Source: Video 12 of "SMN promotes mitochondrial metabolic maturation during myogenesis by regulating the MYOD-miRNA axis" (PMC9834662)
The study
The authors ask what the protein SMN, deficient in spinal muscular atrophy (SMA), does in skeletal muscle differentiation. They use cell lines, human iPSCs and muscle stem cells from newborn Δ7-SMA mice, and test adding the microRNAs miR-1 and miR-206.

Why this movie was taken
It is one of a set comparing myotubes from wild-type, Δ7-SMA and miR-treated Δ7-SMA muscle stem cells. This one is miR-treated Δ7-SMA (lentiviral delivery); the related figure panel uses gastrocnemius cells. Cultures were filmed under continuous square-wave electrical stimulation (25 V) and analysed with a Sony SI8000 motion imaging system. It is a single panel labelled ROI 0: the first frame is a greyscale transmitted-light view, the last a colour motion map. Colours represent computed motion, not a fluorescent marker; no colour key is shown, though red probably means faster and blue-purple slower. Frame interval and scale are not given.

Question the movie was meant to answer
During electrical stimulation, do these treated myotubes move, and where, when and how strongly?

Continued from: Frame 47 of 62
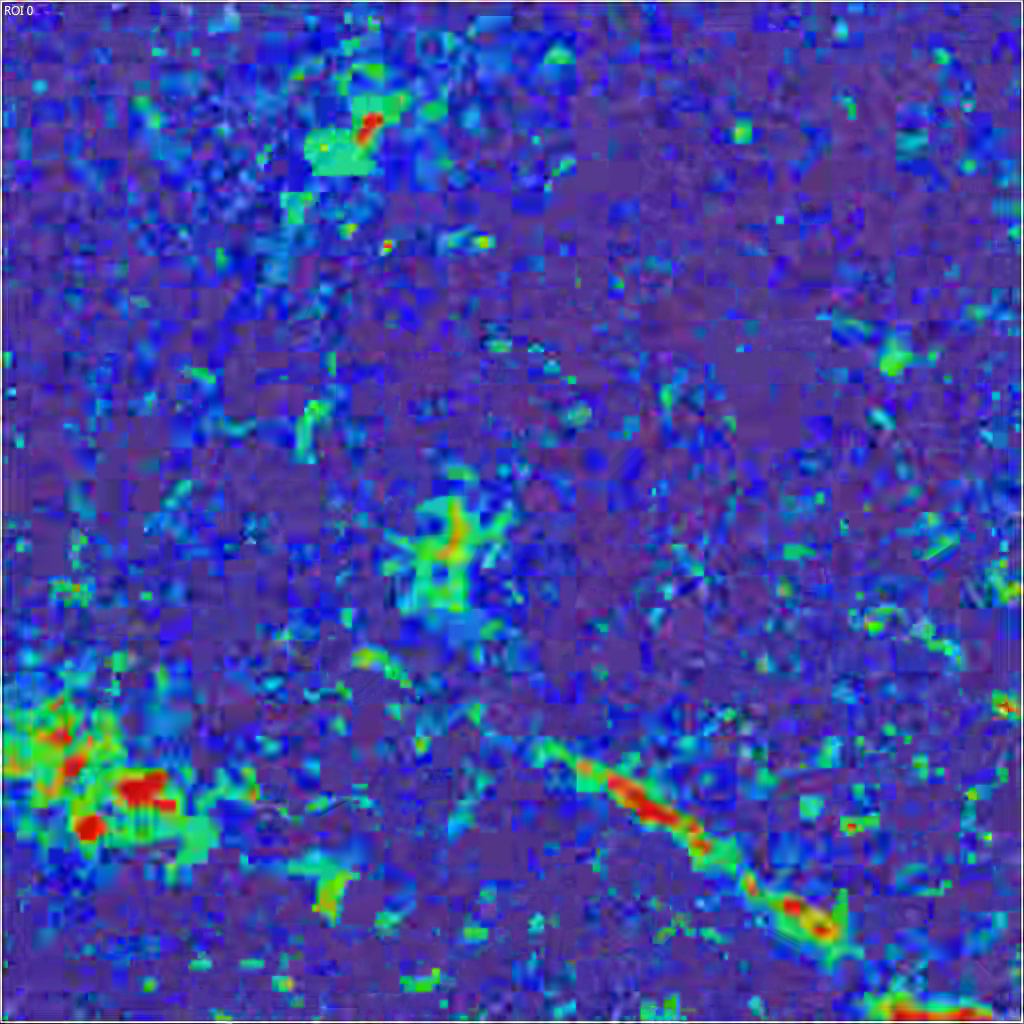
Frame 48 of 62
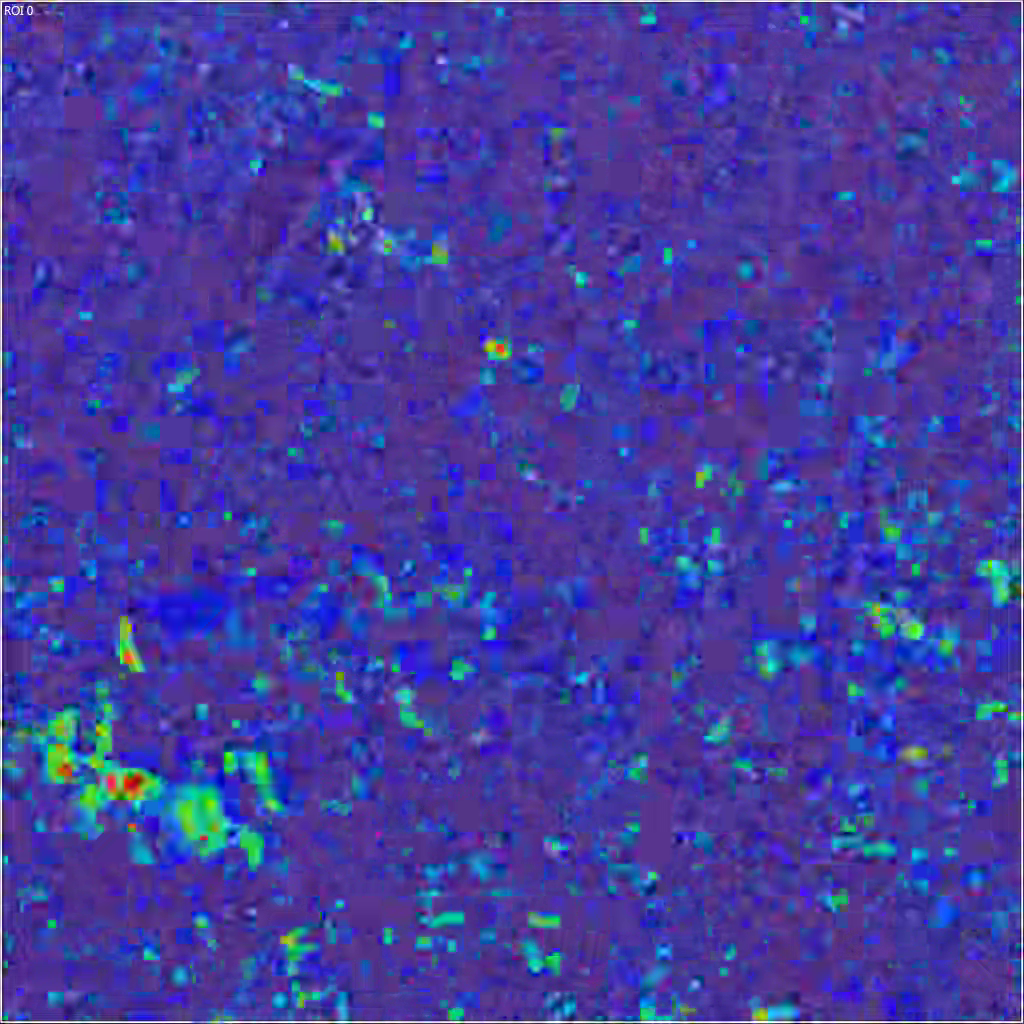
Most of the myotubes have probably reached peak shortening and paused, with cross-bridges holding them still before they lengthen. Within one frame step the lower-right diagonal and the band at the bottom edge drop from fast to near background, and the thick cable loses its last fast spot along with the slow motion around it. This nearly matches the stop three frames after the first burst. In both earlier cycles the cable moved again soon afterward, and in the paired transmitted-light recording it is now at full displacement, so stillness here does not mean relaxation.

The lower-left group again keeps moving as the others stop, though more slowly, and its motion again reaches down and right in an oblique line of patches. That recurrence makes the longer activity a property of these cells, perhaps from slower or staggered shortening, or early release against stretched neighbours.

The straight bundle's lower end stops in the same step, so it shares the pause, as expected of another shortening cell rather than of mistracking.

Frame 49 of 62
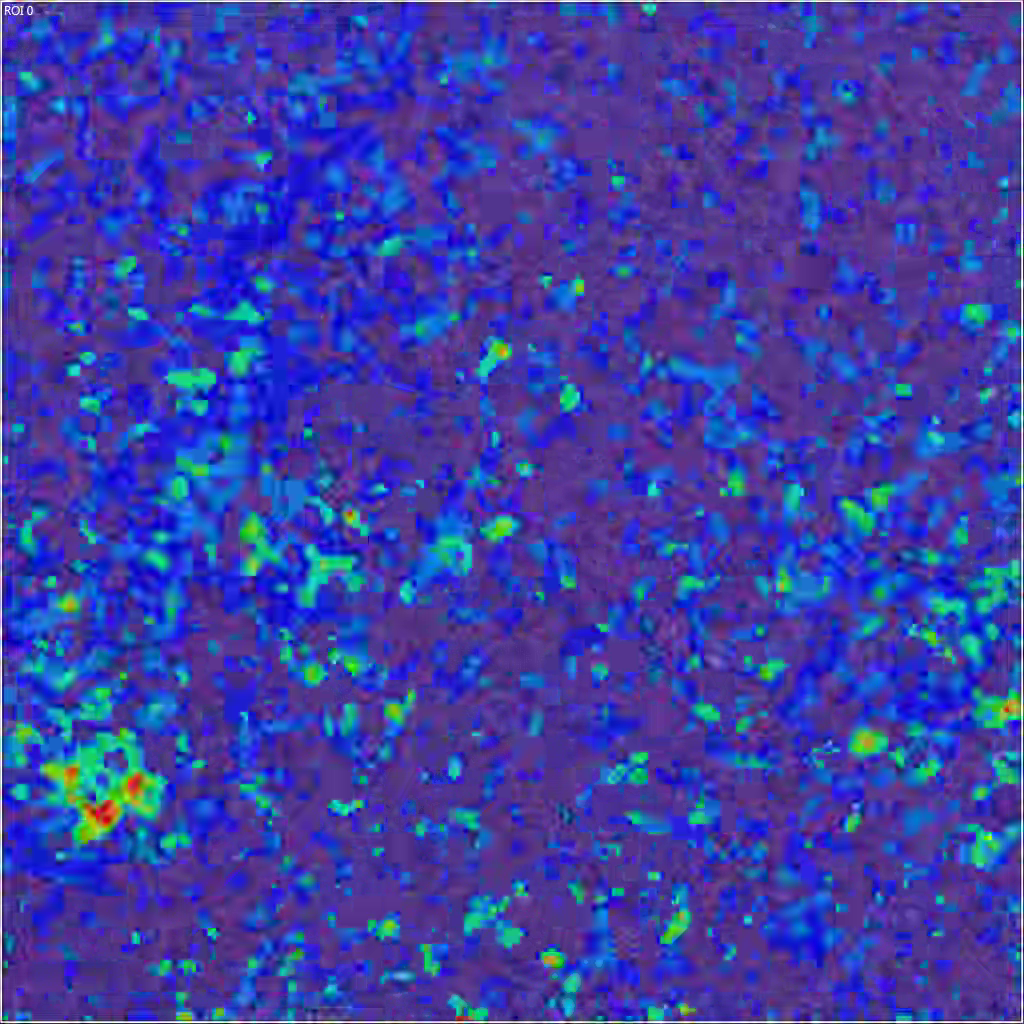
The lower-left muscle group is probably starting to lengthen, and its slackening tension is letting the surrounding cell layer creep back. Its oblique far end goes quiet while fast motion gathers into a tight cluster near the left edge, and slow, patchy motion rises across the left side and upper left, which had been nearly still one frame earlier. The same order followed the first burst, so this is probably a repeatable phase of the twitch. Breadth and low speed fit passive recoil through adhesions and matrix better than new contraction, although the cable's own early, slow lengthening could contribute.

The thick cable shows no continuous fast band yet, so the return that would confirm its pause at peak shortening is still pending. Cells toward the right edge also quicken in scattered patches, perhaps weak recoil around the lower-right diagonal, but without a coherent band; a slight shift of the culture could add to this wider rise.

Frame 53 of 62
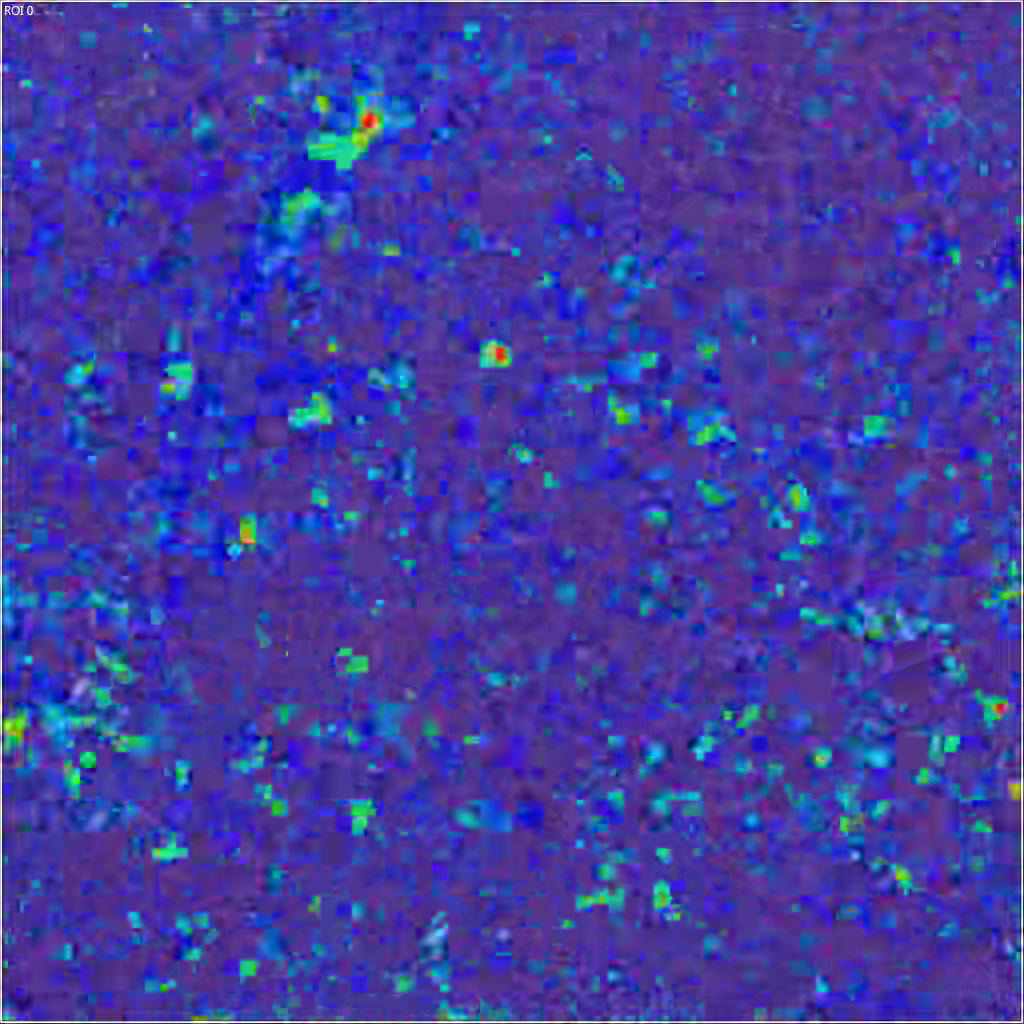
The thick cable is probably lengthening again, which supports my suggestion that it had paused at peak shortening. The lower-left muscle group surges first, with motion reaching up the left edge, and weakens as the cable's upper half moves as a broad band. This band narrows around a fast spot near its upper end and then breaks into fading patches. The cable's return has now followed each burst by five or six frames, and its slower fade again fits calcium reuptake, cross-bridge detachment and viscous recoil. The paired transmitted-light recording shows the cable moving back toward rest, so a second twitch is unlikely.

The cable's lower stretch moves one step before its upper half, so the return starts low and spreads up; release of lower-left tension might help start it.

The straight bundle's lower end, still since the contraction phase, moves again as the lower cable does, which fits shortening followed by return in that bundle as well. The lower-right diagonal shows only fragments, without a coordinated return fast enough to stand out.

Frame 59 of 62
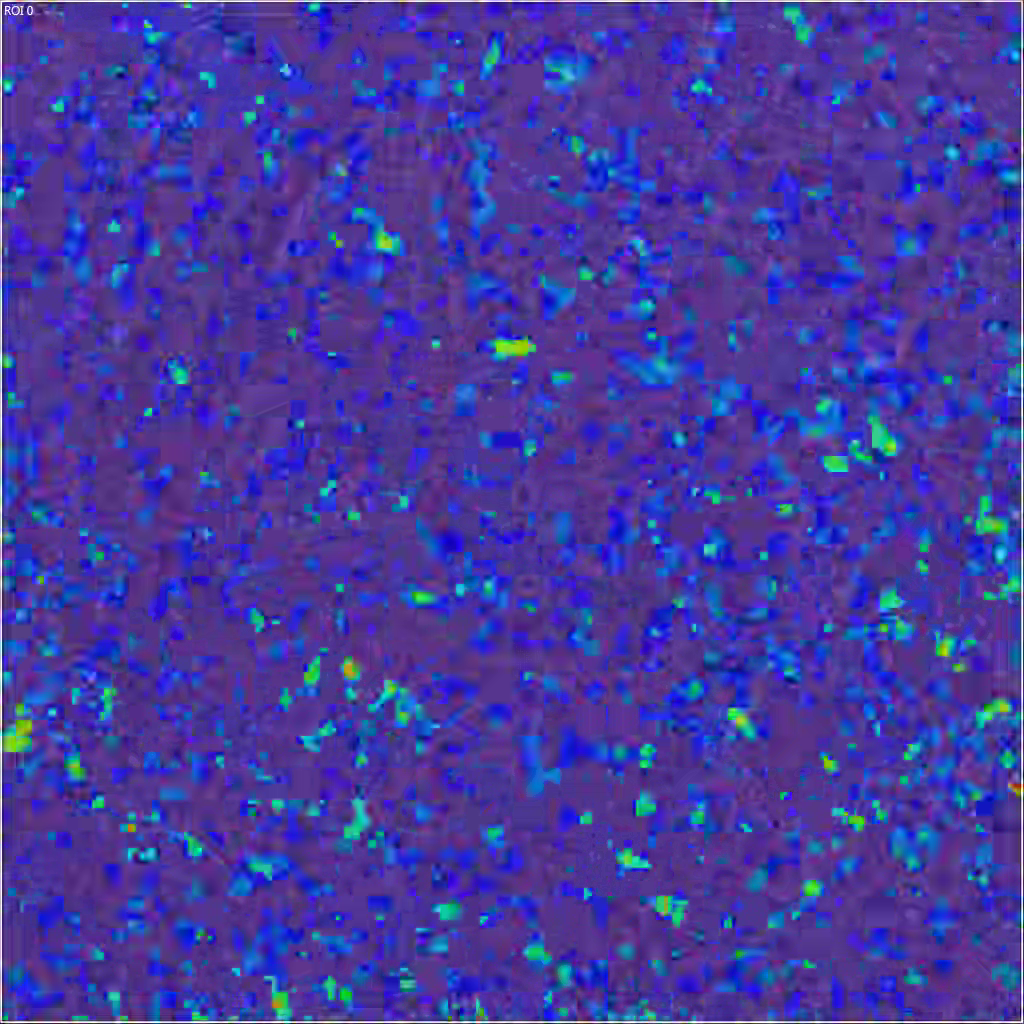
The myotubes have probably completed their third twitch and are resting before the next. The thick cable's upper half thins to a broken chain over one frame step, keeps only a faint trace at its upper end in the next, and then falls to background; the lower-left group also shrinks to scattered patches. A rest has now followed all three return movements, fitting calcium largely returned to the sarcoplasmic reticulum and cross-bridges mostly detached, although the map shows neither.

Short streaks among cells toward the right edge flicker without forming a sustained band, so coordinated contraction there is still not evident. In the latest frame, weak specks rise almost everywhere, including the usually quiet upper right; tracking noise or a slight shift of the culture is likelier than a new twitch. A small central spot also reappears during this rest, but it lies where the earlier isolated spot did, apart from the straight bundle's lower end, so it does not count against twitching in that bundle.

At the earlier spacing of 16–17 frames, the cable should restart around frame 61 or 62.

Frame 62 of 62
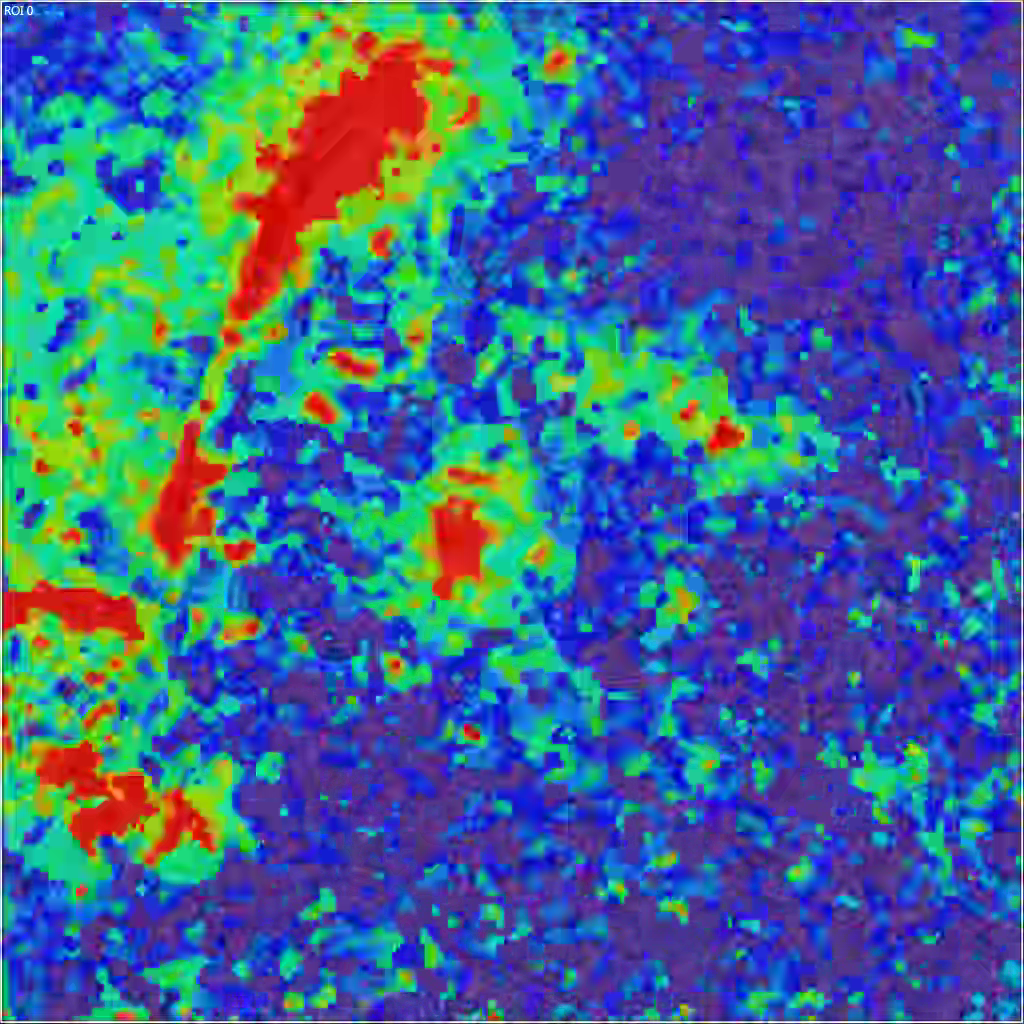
The same myotubes have probably begun a fourth contraction, on the beat predicted from the earlier cycles. After two more near-still frames, the thick cable's upper half and lower stretch move fast within one frame step, joined by a thin strand, together with the left-edge band, the lower-left group, the straight bundle's lower end and, more weakly, the diagonal right of centre. Intervals of 17, 16 and 17 frames fit pacing well, though without a stimulus marker a regular spontaneous rhythm remains possible. In C2C12 myotubes, rhythmic contractions are synchronised with the pulses and only a few cells twitch unstimulated (PMC3534077). The map looks faster than in the first and third bursts because this shortening falls within one frame step. The paired transmitted-light recording shows the cable's upper end travelling about equally far in all four twitches, which suggests that calcium release and reuptake keep up with this rate.

The lower-right diagonal is still quiet, as its usual delay predicts, but the movie ends before its turn.

These treated myotubes therefore move rhythmically, mainly in a few cells on the left and in the central bundle. Untreated Δ7-SMA myotubes in a companion film also twitch, so movement alone does not show that the microRNAs improved it; that needs a quantified comparison.

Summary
In a working myotube, a field pulse depolarises the membrane, calcium leaves the sarcoplasmic reticulum, and myosin shortens the cell until calcium is pumped back. This culture behaved as though that chain was running rhythmically in a subset of its myotubes. The movie opened as the thick, curved cable, a myotube or bundle, finished lengthening (frames 2–5). Fast bursts began at frames 12, 29, 45 and 62, recruiting the cable, the lower end of the straight bundle beside it, a band at the left edge and a lower-left group together. A long lower-right diagonal followed at frames 14, 30 and 47. After a pause at peak shortening, the lower-left group and then the cable moved back (frames 16–21, 33–38 and 49–54), more slowly, probably as calcium reuptake and cross-bridge detachment let stretched matrix pull them. The map has no direction, but the paired transmitted-light recording of the same field shows this outward, held and return sequence. Rests came before each burst. Slower motion around the cable was probably neighbouring cells carried through adhesions. Calcium, force and sarcomeres were not visible.

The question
Partly answered. These treated myotubes clearly move, and repeatedly: the cable restarts in the same place at frames 12, 29, 45 and 62, and the diagonal at 14, 30 and 47. Motion is strongest in the cable, left-edge band, lower-left group and straight bundle's lower end, while the upper right stays still, which argues against a whole-dish jolt. The 16–17-frame spacing fits pacing. The cables in the companion untreated Δ7-SMA film twitch at a similar spacing, which favours an external pacemaker if the frame intervals match, but the wild-type film bursts less evenly, and none carries a stimulus marker or unstimulated period. The maps look much faster at frames 29 and 62 than at 12 and 45, but the cable travels about equally far each time; the difference comes from whether the shortening falls in one frame step or two. Strength is only relative, because no colour key, scale or frame interval is given. Since untreated myotubes also move, whether miR-1 and miR-206 improved contraction needs quantification across cultures.

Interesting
1. The cable moves fast in two stretches joined by a thin, slower strand near its middle (frames 29, 45 and 62). In the paired recording its upper end is drawn down along the cable, while its middle and lower stretches move sideways, toward the inside of its curve. This is what a curved fibre would do if it shortens and straightens under tension; crossing strands may tether the slower part. Moderate confidence; uneven sarcomere activity could look similar. Finer motion vectors and α-actinin staining would test this.

2. The lower-right diagonal starts one or two frames after the cable in all three complete cycles. Slower excitation or calcium release could delay it. The lag is fairly certain, its cause is not. Faster filming with a calcium indicator and a pulse marker would separate late calcium from late shortening.

3. The straight bundle beside the cable also twitches. Its lower end moves up about half as far as the cable's upper end moves, its upper part is drawn down, and both return, so it is probably shortening itself, although the cable may help pull its upper part. Many other myotube-like cells, such as those in the upper right, barely move; they may be immature, poorly transduced or firmly anchored. Low confidence on the cause; calcium imaging, then staining for vector reporter, myosin and adhesions in the same field, could distinguish these.

